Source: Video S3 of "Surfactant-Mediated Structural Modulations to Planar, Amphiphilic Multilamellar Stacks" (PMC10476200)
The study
The authors mix the bilayer-forming phospholipid POPC with a water-soluble, micelle-forming zwitterionic surfactant (DDAPS or O-Lyso-PC) at various ratios, dry the mixtures as films on solid supports, and examine the structures formed when the films take up water. Most samples are hydrated by water vapour at 98% relative humidity; a separate set of movies uses liquid water. There are no cells.

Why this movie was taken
It belongs to the liquid-water set, which covers POPC alone and four ratios of each surfactant. Here a dried 1:2 (molar) POPC:DDAPS mixture on a glass support receives 10 µL of deionized water placed directly on top. Single panel, brightfield, 20X air objective, greyscale; no fluorescent dye is included, so contrast comes only from the material itself. Scale bar (white, lower right) 20 µm. The frame interval, total duration and moment of water addition relative to the first frame are not stated, and no clock is printed.

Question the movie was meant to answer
What, if anything, happens to the appearance of a dried 1:2 POPC:DDAPS film in direct contact with liquid water, where in the field, and over what course?

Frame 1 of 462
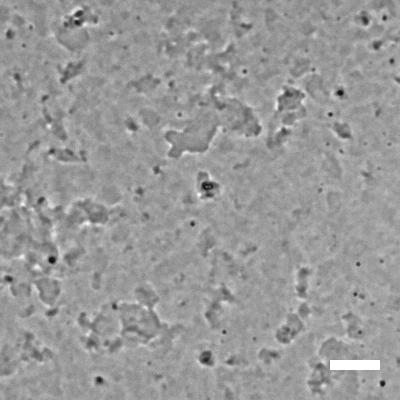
The film is a cell-free mixture of two amphiphiles that favour different assemblies. POPC has two chains and a roughly cylindrical shape, so in water it packs into bilayers, which stack as lamellae or close into vesicles. DDAPS has one chain beneath a bulky zwitterionic headgroup, so it favours curved micelles and dissolves as monomers below its critical micelle concentration. At two DDAPS per POPC, the surfactant could turn bilayers into mixed micelles. Liquid water, however, also gives DDAPS a reservoir to escape into, which would leave POPC-richer bilayers behind. The experiment tests how hydration, swelling, solubilization and surfactant loss play out together.

At this moment the material lies as an uneven deposit on the glass. Flat, irregular patches up to roughly 20 µm across, with ragged edges, sit among thicker, rougher clumps and small dense specks. Without dye, contrast reflects thickness and refractive index, so composition cannot be read directly; the patches are probably thin lamellar domains, and the smooth areas between them may be bare glass or a thinner, uniform film. No clear vesicles or myelin-like tubes are visible. One still frame cannot show whether water has already arrived, so this is a reference state, not necessarily a dry one.

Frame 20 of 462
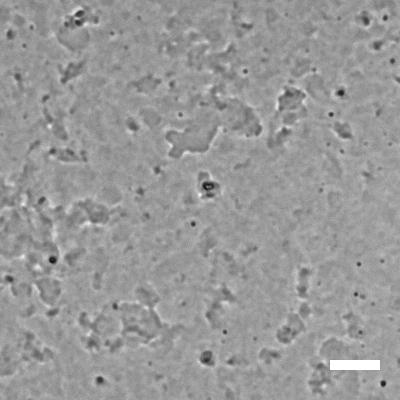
The POPC:DDAPS film does not restructure over this interval. The patches keep their ragged outlines, the clumps keep their internal texture and the dense specks stay in place relative to one another. No edge rounds up or retracts, and nothing swells, buds or detaches.

That stillness suggests the deposit is not yet in contact with bulk water. A film this rich in a water-soluble surfactant would be expected to respond quickly once flooded, as water enters between headgroups, fluidizes the chains and lets DDAPS leave. Flooding should also sharply cut the refractive-index step at the film surface. Contrast instead holds steady for most of the interval and slips by only about a tenth in the last three frames, with no edge moving, which is more like a small focus change than wetting. The likeliest reading is therefore a dry or only humidity-softened film before the drop arrives. A wetted but slowly responding film cannot be excluded, because neither the moment of water addition nor the frame interval is known.

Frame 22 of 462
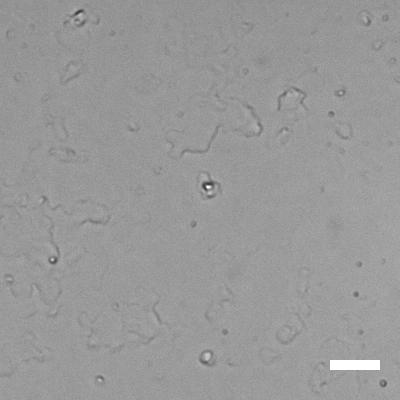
The POPC:DDAPS film most likely keeps its layout here, and the sudden fading is better read as a change in how it is imaged than as dissolution. Patch interiors and clump texture fade across the whole field within two frames, yet ragged patch edges persist as thin lines in the same places, with no rounding, shrinkage or advancing front.

Edge fringes turn from bright to dark and several dense specks gain bright centres, a reversal that points to a focus shift. Thin, transparent lipid layers give little brightfield contrast in focus, so the earlier "rougher clumps" were probably partly defocus fringes.

The shift could be manual refocusing, or the drop's arrival displacing the focus. Water would also lower the refractive-index step at the film surface, adding to the fading. Very rapid loss of the thinnest material, as DDAPS dissolves or forms mixed micelles with POPC, cannot be excluded, but swelling or solubilization is not yet demonstrated.

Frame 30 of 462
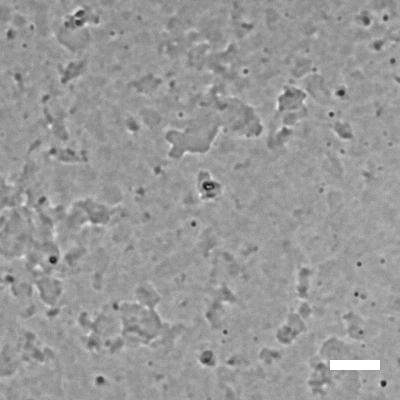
The POPC:DDAPS film has kept its material and layout, so the earlier fading was not dissolution. Patch interiors and clump texture stay faint for several frames, then return across the whole field within a few more. They fill the same ragged outlines, and the dense specks keep their positions while their bright centres turn dark again. Dissolved or micellized lipid would not reassemble into identical patches, so the rapid loss that frame 22 left open is now very unlikely.

A passage through focus explains this best: a thin, transparent lipid layer shifts the phase of light but absorbs little, so it nearly vanishes in focus and reappears with defocus. The recovery also weakens the idea that water had lowered the refractive-index step, since that loss of contrast should have lasted. No patch swells, rounds or sheds material, so the film is probably still dry or only humidity-softened, although wetting without a visible response remains possible.

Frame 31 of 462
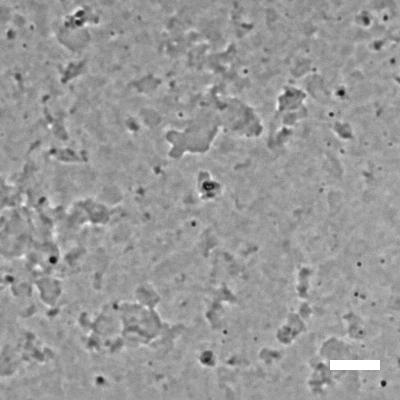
The POPC:DDAPS film does not restructure over this single frame. Every patch keeps its ragged outline, the clumps keep their internal folds and the dense specks stay where they were. What changes is how strongly they show: fine contrast rises by about a fifth, far more than between ordinary neighbouring frames, and returns to its level before the fade. This is the last step of the focus recovery already under way.

The full return adds weight to the view that no material was lost during the earlier fading, since the same layout comes back at its original strength. It also gives no sign of hydration: surfactant leaving the film, or water swelling the lamellae, would be expected to soften or move these edges, and none has moved. One frame of unknown length is too short to rule out slow water uptake, so the film is still best treated as not yet visibly responding.

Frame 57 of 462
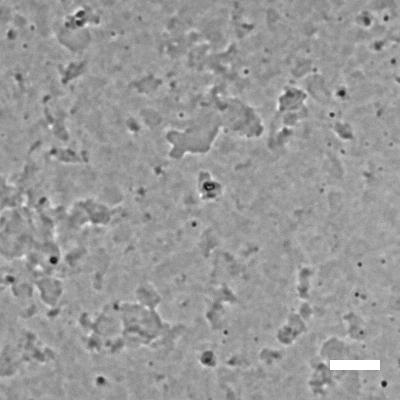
The POPC:DDAPS film again holds its structure, now over 26 frames rather than one. The large patches keep every lobe of their ragged edges, the clumps keep their folds and the dense specks stay fixed relative to one another; a very slight displacement shared by the whole field is stage drift, not movement of the lipid.

The longer stillness matters more than the earlier single-frame check. Steady water uptake or DDAPS loss should accumulate, thinning patches or softening their corners, and neither has built up here. Ragged outlines also persist, whereas a fluid, freely spreading lamella would tend to round off to lower its edge energy, so the material is probably still stiff or pinned to the glass. This fits a film that bulk water has not yet reached, although a wetted film that responds very slowly would look the same.

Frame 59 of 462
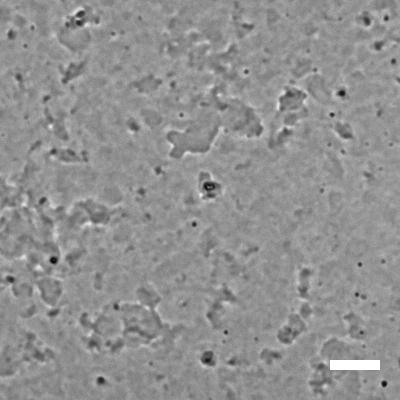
The POPC:DDAPS film keeps its structure over these two frames, but something is probably arriving above it. The broad patches keep their lobed, ragged margins, the clumps keep their folds, and the dense specks keep their spacing, while the whole field dims by about 5% in two steps. Brightness had been constant until now, and the film's fine contrast rises slightly rather than falling. A shadow entering the light path would do this; the pipette tip or the hanging drop is a plausible source, although neither is visible.

The film itself shows no abrupt response: no wetting front crosses the field, no patch contrast collapses and no lipid tubes or vesicles sprout from the edges. It is still most simply read as not yet reached by bulk water, perhaps just before it is. Slow uptake too gradual to see here remains possible.

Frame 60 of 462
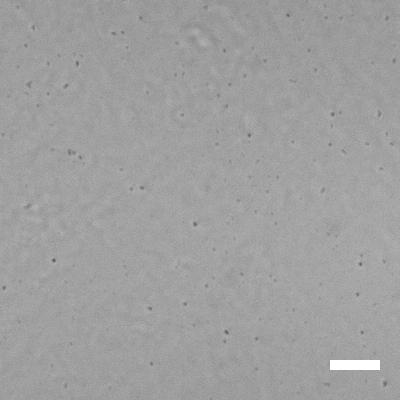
The POPC:DDAPS film has most likely just met the water drop, and its visible structures vanish within one frame. Broad patches, ragged edges and even thick clumps disappear together, while several small specks stay sharp and in the same places on the glass, so the field has not moved. Unlike the frame 22 fade, no edge lines remain, so a focus shift alone is a poor explanation. This supports the view that the film was not yet flooded before.

Water probably hydrates the headgroups, and abundant DDAPS breaks POPC layers into mixed micelles or other assemblies too small to resolve. The drop's flow may also have lifted material off: a soft, blurred feature near the former upper clumps could be lipid out of focus. Water also cuts the refractive-index step, hiding any thin hydrated film left behind. Whether the patches stay absent will help separate these possibilities. The persistent specks are probably undissolved or foreign particles stuck to the glass.

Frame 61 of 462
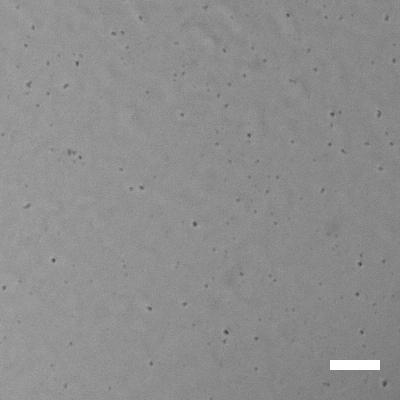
The POPC:DDAPS film stays gone, and the little that remained of it is still clearing. The soft, blurred feature near the former upper clumps is fainter and more spread out, and the weak mottling elsewhere has smoothed, while no patch edge or clump returns. Most of the loss therefore fell within the previous single-frame step, with only a faint tail here.

This tail would fit the last swollen lipid and surfactant mixing into the water as DDAPS-rich micelles or other assemblies too small to resolve, but flow carrying material out of the focal plane would look similar. The specks are slightly crisper and in the same places, so the glass is near focus and was not swept clean. A thin hydrated layer could still lie there unseen. The field darkens unevenly, by about 8% on one side and about 14% on the other, probably because the settling drop's curved surface, or the pipette leaving it, redirects the light; it is not new material.

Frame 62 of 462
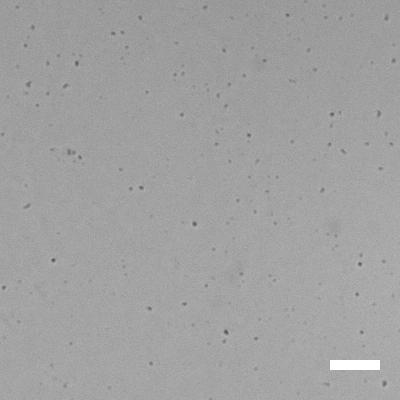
The last visible traces of the POPC:DDAPS film have now dispersed. The soft, blurred remnant near the former upper clumps and the broad mottling are gone, leaving a nearly uniform background. Small differences in lipid and surfactant concentration bend light, so this smoothing probably means the released material has mixed into the drop, by diffusion of DDAPS-rich mixed micelles or similarly small assemblies, or by flow carrying it away. Brightfield cannot tell those apart or reveal a thin bilayer left on the glass.

The small specks keep their positions and sharpness without shrinking, so they resist whatever removed the film and are more likely foreign particles or marks on the glass than undissolved surfactant. With them near focus and no patch edge returning, the loss looks less and less like the earlier focus fade. The lopsided shade also lifts and the field returns to its brightness of two frames ago, supporting the view that the darkening came from the settling drop's surface or the pipette. No vesicles or tubes are visible.

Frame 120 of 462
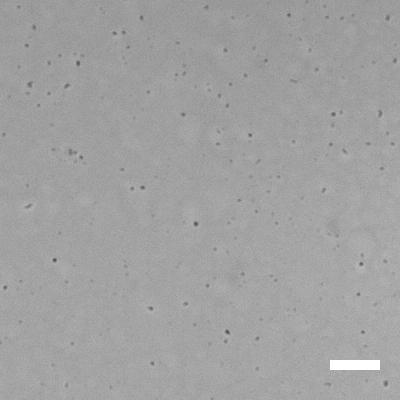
POPC and DDAPS are probably assembling again across the whole field. Faint pale spots appear about 15–30 frames after the film vanished, many of the first beside specks, and by about frame 110 they crowd nearly everywhere. Most are only about 3–6 µm wide; the broadest, near the centre and toward the right edge, are about 7–8 µm and become steadily brighter. They do not retrace the old patches, and they build up over tens of frames, unlike the abrupt loss, so this is not the dry film returning.

A plausible cause is dilution: as DDAPS spreads through the drop and its monomer concentration falls, mixed micelles lose surfactant and the POPC left behind favours bilayers, which could close into vesicles. A thin, unseen POPC-rich film swelling off the glass would look similar, since lipid films in low-salt water can form surface-attached micrometre-sized buds or a foam-like mesophase on the way to giant vesicles [PMC12716198]. The specks keep the same sharpness throughout, so a focus change does not explain the spots. No membrane outline is resolved. If assembly is real, the spots should grow.

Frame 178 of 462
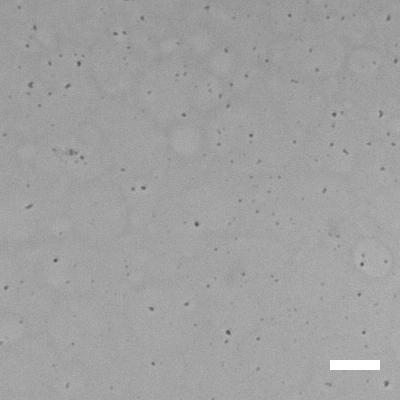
The POPC and DDAPS assemblies grow where they are, and the field turns from many small spots into a close-packed layer of pale, rounded discs. By about frame 160 discs roughly 10–25 µm across fill nearly the whole view and meet along thin dark seams, while most of the small spots between them have gone. A bright disc near the centre widens in place from about 7 to 10 µm, and one at the lower right reaches about 12 µm, overlapping specks on the glass and shifting a few micrometres past them.

The specks stay equally sharp during this growth. When focus briefly shifts and the specks turn bright, the central disc's width changes by only about a tenth. Defocus alone therefore does not explain the enlargement.

The likeliest process is giant vesicles or vesicle-like buds swelling with water and merging, as falling DDAPS leaves bilayers richer in POPC. Fewer, larger discs in place of many small ones fit coarsening of this kind, but no single merger is resolved. Crowded discs with seams resemble a foam of soft membranes. Surfactant-rich droplets could coarsen similarly, since no bilayer is seen.

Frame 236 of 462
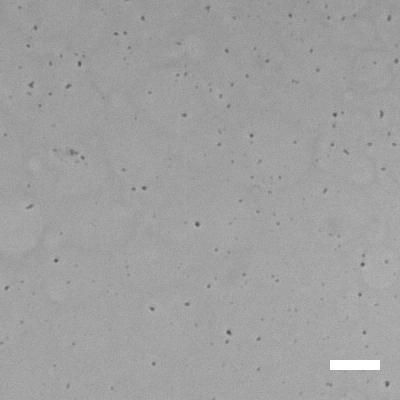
The layer of POPC and DDAPS assemblies has stopped growing visibly and is now drifting slowly and fading. The packed pale discs still meet along dark seams over much of the field and keep sizes near 10–25 µm, but their contrast weakens. The lower-right disc slides about 6 µm over the fixed specks, uncovering the pair it had overlain. The bright central disc drifts about 3 µm the same way, shrinks in apparent width and fades out. A small spot near the left margin also moves several micrometres, and a broad pale disc, roughly 20 µm across, becomes prominent at the left edge.

Most of this drift shares one direction, so weak flow within the drop probably carries the objects, and they are not firmly pinned to the glass. Because the specks stay equally sharp, the fading fits discs rising away from the focal plane or their contents becoming optically closer to the surrounding water; rupture or re-solubilization by remaining DDAPS would look similar.

Reassembly by surfactant dilution remains the simplest account of the growth that came before, but no bilayer is resolved yet.

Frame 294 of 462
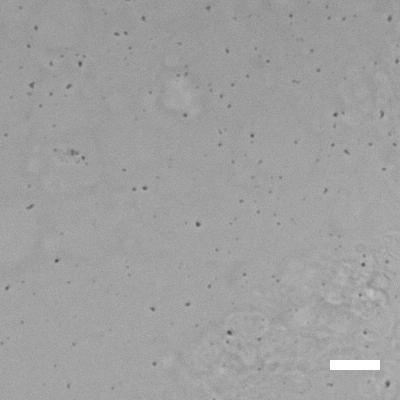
POPC and DDAPS now also appear as a crowded, larger-scale assembly, probably a loose cluster of POPC-rich vesicles or swollen bilayer fragments. Faint texture first shows near the lower-right edge, then within about 30 frames it covers much of that quadrant as packed curved outlines and pale lobes a few micrometres wide. Its boundary moves inward, and the pale disc nearby had drifted back toward the top of the field before leaving or fading at the edge, so flow probably carries at least part of the cluster in from elsewhere in the drop. Specks stay sharp and fixed beneath it, ruling out refocusing as the cause. Elsewhere the fainter layer of broad discs and seams is still present, so the cluster joins it rather than replacing it.

Near the upper centre, a separate irregular pale patch appears within about six frames, reaches about 15 µm across and changes shape, suggesting soft material rather than one taut vesicle.

Falling DDAPS concentration could let POPC-rich bilayers form and cluster, but undissolved film fragments hydrating as they drift would look similar. No individual bilayer is resolved, and the cluster was not seen forming here.

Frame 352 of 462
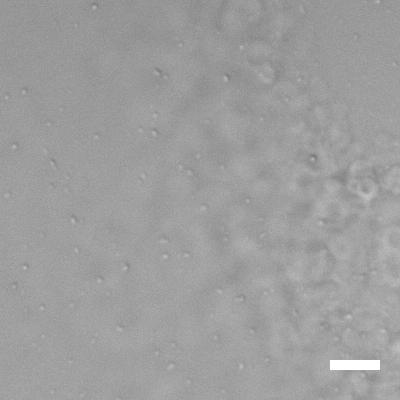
POPC and DDAPS are now most likely present as loose aggregates of vesicle-like bodies, carried through the drop as bounded bands rather than growing here. Early on, parts of the aggregate slide about 14–17 µm inward and upward over fixed specks in about 30 frames, and clear water opens behind it. The pale patch near the upper centre moves less than 2 µm meanwhile, so it probably sits nearer the glass or in slower water.

The specks then streak and jump sideways together in steps of up to about 50 µm or more, so the stage is panned. The first aggregate leaves the view, mostly clear water with specks passes, and another crowded band enters from the other side. The later images therefore show a neighbouring region, not the same aggregate evolving.

In this second band, packed loops, many roughly 5–15 µm across, become clearer, and their changing arrangement while the specks hold still suggests soft, loosely connected bodies. Rounded, closed rims favour POPC-rich vesicles formed as DDAPS leaves, although swollen film fragments or surfactant-rich droplets remain possible because no bilayer is resolved. Finally, the specks gain bright centres, showing a focus change; the softer loops are not evidence of dissolution.

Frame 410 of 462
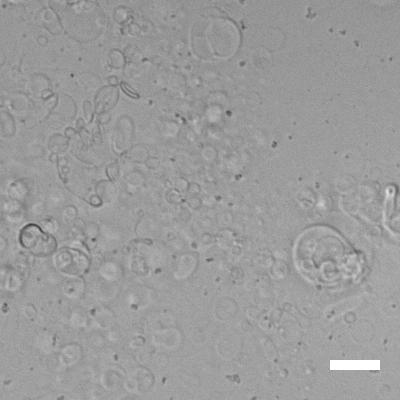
The 1:2 POPC:DDAPS mixture clearly contains giant vesicles, so the film's disappearance on wetting did not leave all its POPC in small micelles. Packed loops sharpen as soon as focus returns at about frame 355, and from about frame 366 panning reveals separate vesicles with thin closed rims. Some enclose smaller vesicles, most plainly a body about 25 µm wide at the lower right at the end. Elongated bodies joined by threads and small beads suggest floppy membranes with excess area. Nested walls and non-spherical shapes make surfactant-rich droplets unlikely. Thicker, darker rims on a few vesicles are probably several stacked bilayers.

This fits DDAPS escaping into the drop, leaving bilayers rich in POPC that swell and close. Direct swelling of film fragments, without a micellar stage, would give similar shapes.

The formation of these particular vesicles is not shown: specks and vesicles streak together in repeated pans of about 50–110 µm, so new areas keep entering view. Late on, the bead chain and a vesicle with an internal bud shift together by about 100 µm with little change in shape, consistent with further panning. Crowded and emptier areas alternate, so the frame 352 band is one of several clusters.

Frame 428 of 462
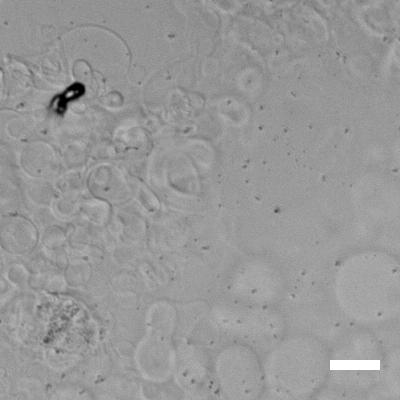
The wet POPC:DDAPS mixture contains large, varied bilayer assemblies over a wide area, not one isolated cluster. A densely packed region gives way to vesicles up to roughly 30 µm across, some enclosing others, and one dumbbell-shaped body has a narrow waist. Such shapes fit floppy bilayers with more area than a sphere needs, probably POPC-rich as DDAPS leaves for the water.

Vesicles and specks move together in steps of roughly 75–120 µm, so the view is being panned. During a pause of several frames, a budded vesicle and its neighbours barely change, so no growth, fusion or division is shown.

Two bodies differ from the thin-walled vesicles. A granular one near the lower left may hold trapped particles or small vesicles. The very dark one, about 15 µm long, could be dense multilamellar lipid, undissolved film or a foreign particle. Smooth, pale rounded bodies at the lower right are probably defocused vesicles, though surfactant-rich droplets remain possible because no membrane is resolved there.

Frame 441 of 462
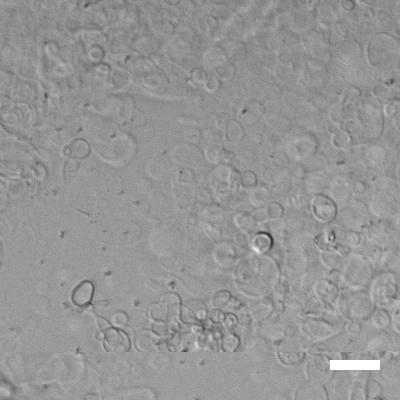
The POPC:DDAPS mixture forms vesicles across yet another region, now as packed clusters with mostly smaller members, many roughly 5–10 µm wide. The vesicles and specks streak together before the new area appears, and the dark body leaves with the panned view, so this abundance is not new growth.

One teardrop-shaped vesicle about 12 µm long is joined by a thin thread to a vesicle with internal contents. The pair stays connected through a further pan of about 70 µm. Over about five frames the teardrop turns by roughly 30°, and the centres of the two vesicles come closer, from about 30 to about 22 µm, as the thread shortens and broadens where it meets the partner. Linked motion of this kind suggests a membrane tether between soft, floppy bilayers rather than chance overlap; tension in the tether could draw them together, though flow could help. Lower down, grape-like vesicles crowd around a granular core, possibly a residual lipid clump from which they swelled, although clumping of free vesicles would look the same. Thick-rimmed examples are probably multilamellar. The straight cut across the lowest vesicles is a camera readout tear, not rupture. No fusion, budding or dissolution is shown.

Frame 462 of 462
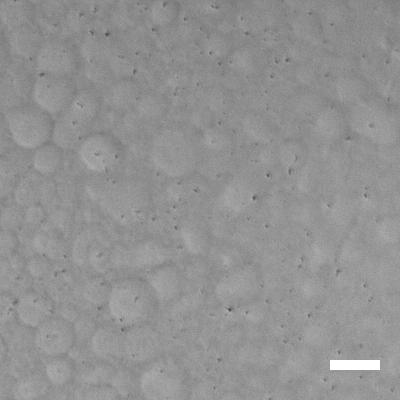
The POPC:DDAPS mixture ends the movie as widespread rounded assemblies, most likely POPC-rich vesicles floating slightly above the glass. The tethered pair keeps moving before panning carries it away. The teardrop turns by about 60°, the link between the two opens into a tube with two resolved walls, and in the last frame before the pan the centres close from about 23 to 14 µm. The partner meanwhile stretches into a pear shape with a trailing tail. The specks on the glass stay fixed, so this is movement of the membranes. It shows how fluid and floppy they are: tension in the tether could reel the partner in, or flow could push it, and no fusion follows in view. Other thin-walled, nested and elongated vesicles change little during a short pause.

Specks and assemblies then streak together into another region, where pale discs, many roughly 10–18 µm in apparent diameter, crowd one side and thin out toward the other. Their rims are soft while the specks on the glass are sharp, so this is probably a change of focal plane and location, not loss of membranes. Surfactant-rich droplets cannot be excluded for these discs alone.

The discs resemble those that grew soon after wetting, which lends some support to those having been vesicles too.

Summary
POPC favours bilayers, whereas DDAPS favours micelles and can leave a hydrated film for bulk water. Through frames 1–59 the 1:2 film held its ragged patches and clumps, probably still dry; the fade and recovery in frames 21–31 was a focus change. The field dimmed at frames 58–59, probably as the pipette or drop arrived, and at frame 60 the patches and clumps vanished within one frame; the last blurred remnants dispersed by frame 62. Mixed micelles, lift-off by flow and loss of optical contrast could each have contributed. In the same, unmoved view, small pale spots then appeared from about frame 75, filled the field by about frame 110, and enlarged into a close-packed layer of discs roughly 10–25 µm across by about frame 160. These later drifted and faded. A crowded aggregate drifted in from about frame 264. Panning from frame 326 showed other bands, and from about frame 366 thin-walled, nested and elongated giant vesicles were clear in several regions. DDAPS dilution leaving POPC-rich bilayers would explain this, but membrane closure was not resolved. No clock is given, so frame numbers cannot be converted to seconds.

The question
The movie answers this largely in outline. The film's visible structure disappears across the whole field between frames 59 and 60, with clearing complete by frame 62 and only small specks left. Rounded assemblies then grow across the same field over roughly 100 frames, while the specks on the glass stay equally sharp, so this is not a focus effect. Giant vesicles are certain later (frames 366–451), in several regions, both clustered and sparser. What links the two is less certain: the discs show no resolved membrane, the aggregates of frames 264–352 are partly carried by flow, and the later views are panned. The movie does not show whether the film became micelles first, whether the discs are the same objects as the later vesicles, or how long either step took.

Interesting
First, loss is abrupt but reassembly is slow and coarsens: many spots of about 3–6 µm give way to fewer packed discs, and one disc widens in place from about 7 to 10 µm (frames 112–178). Growth is clear; vesicles swelling and merging is likely but unproven. In another lipid–amphiphile mixture, dilution turns micelles into vesicles as the amphiphile leaves [PMC10433524], and hydrating lipid films can pass through buds or a foam-like phase [PMC12716198]. In the companion movies, the 1:3 film's texture also vanishes but no comparable discs follow in the same field, and POPC alone keeps its sheet outlines, so the lipid share probably matters. Time-resolved X-ray scattering, or wetting with DDAPS solution above its critical micelle concentration, which should suppress the discs, would test it.

Second, a teardrop vesicle joined to its neighbour by a thread turns, and the pair closes from about 30 to 14 µm between centres as the thread widens into a tube (frames 437–446). The motion is clear; a true membrane tether under tension is likely. Membrane dye with confocal imaging, and osmotic swelling, would test both.

Third, vesicles crowd around a granular core in frame 441, perhaps swelling from residual lipid that escaped dispersal. Confidence is low, because free vesicles could clump there. Dye-labelled POPC, followed at one unpanned clump from wetting, would distinguish these.

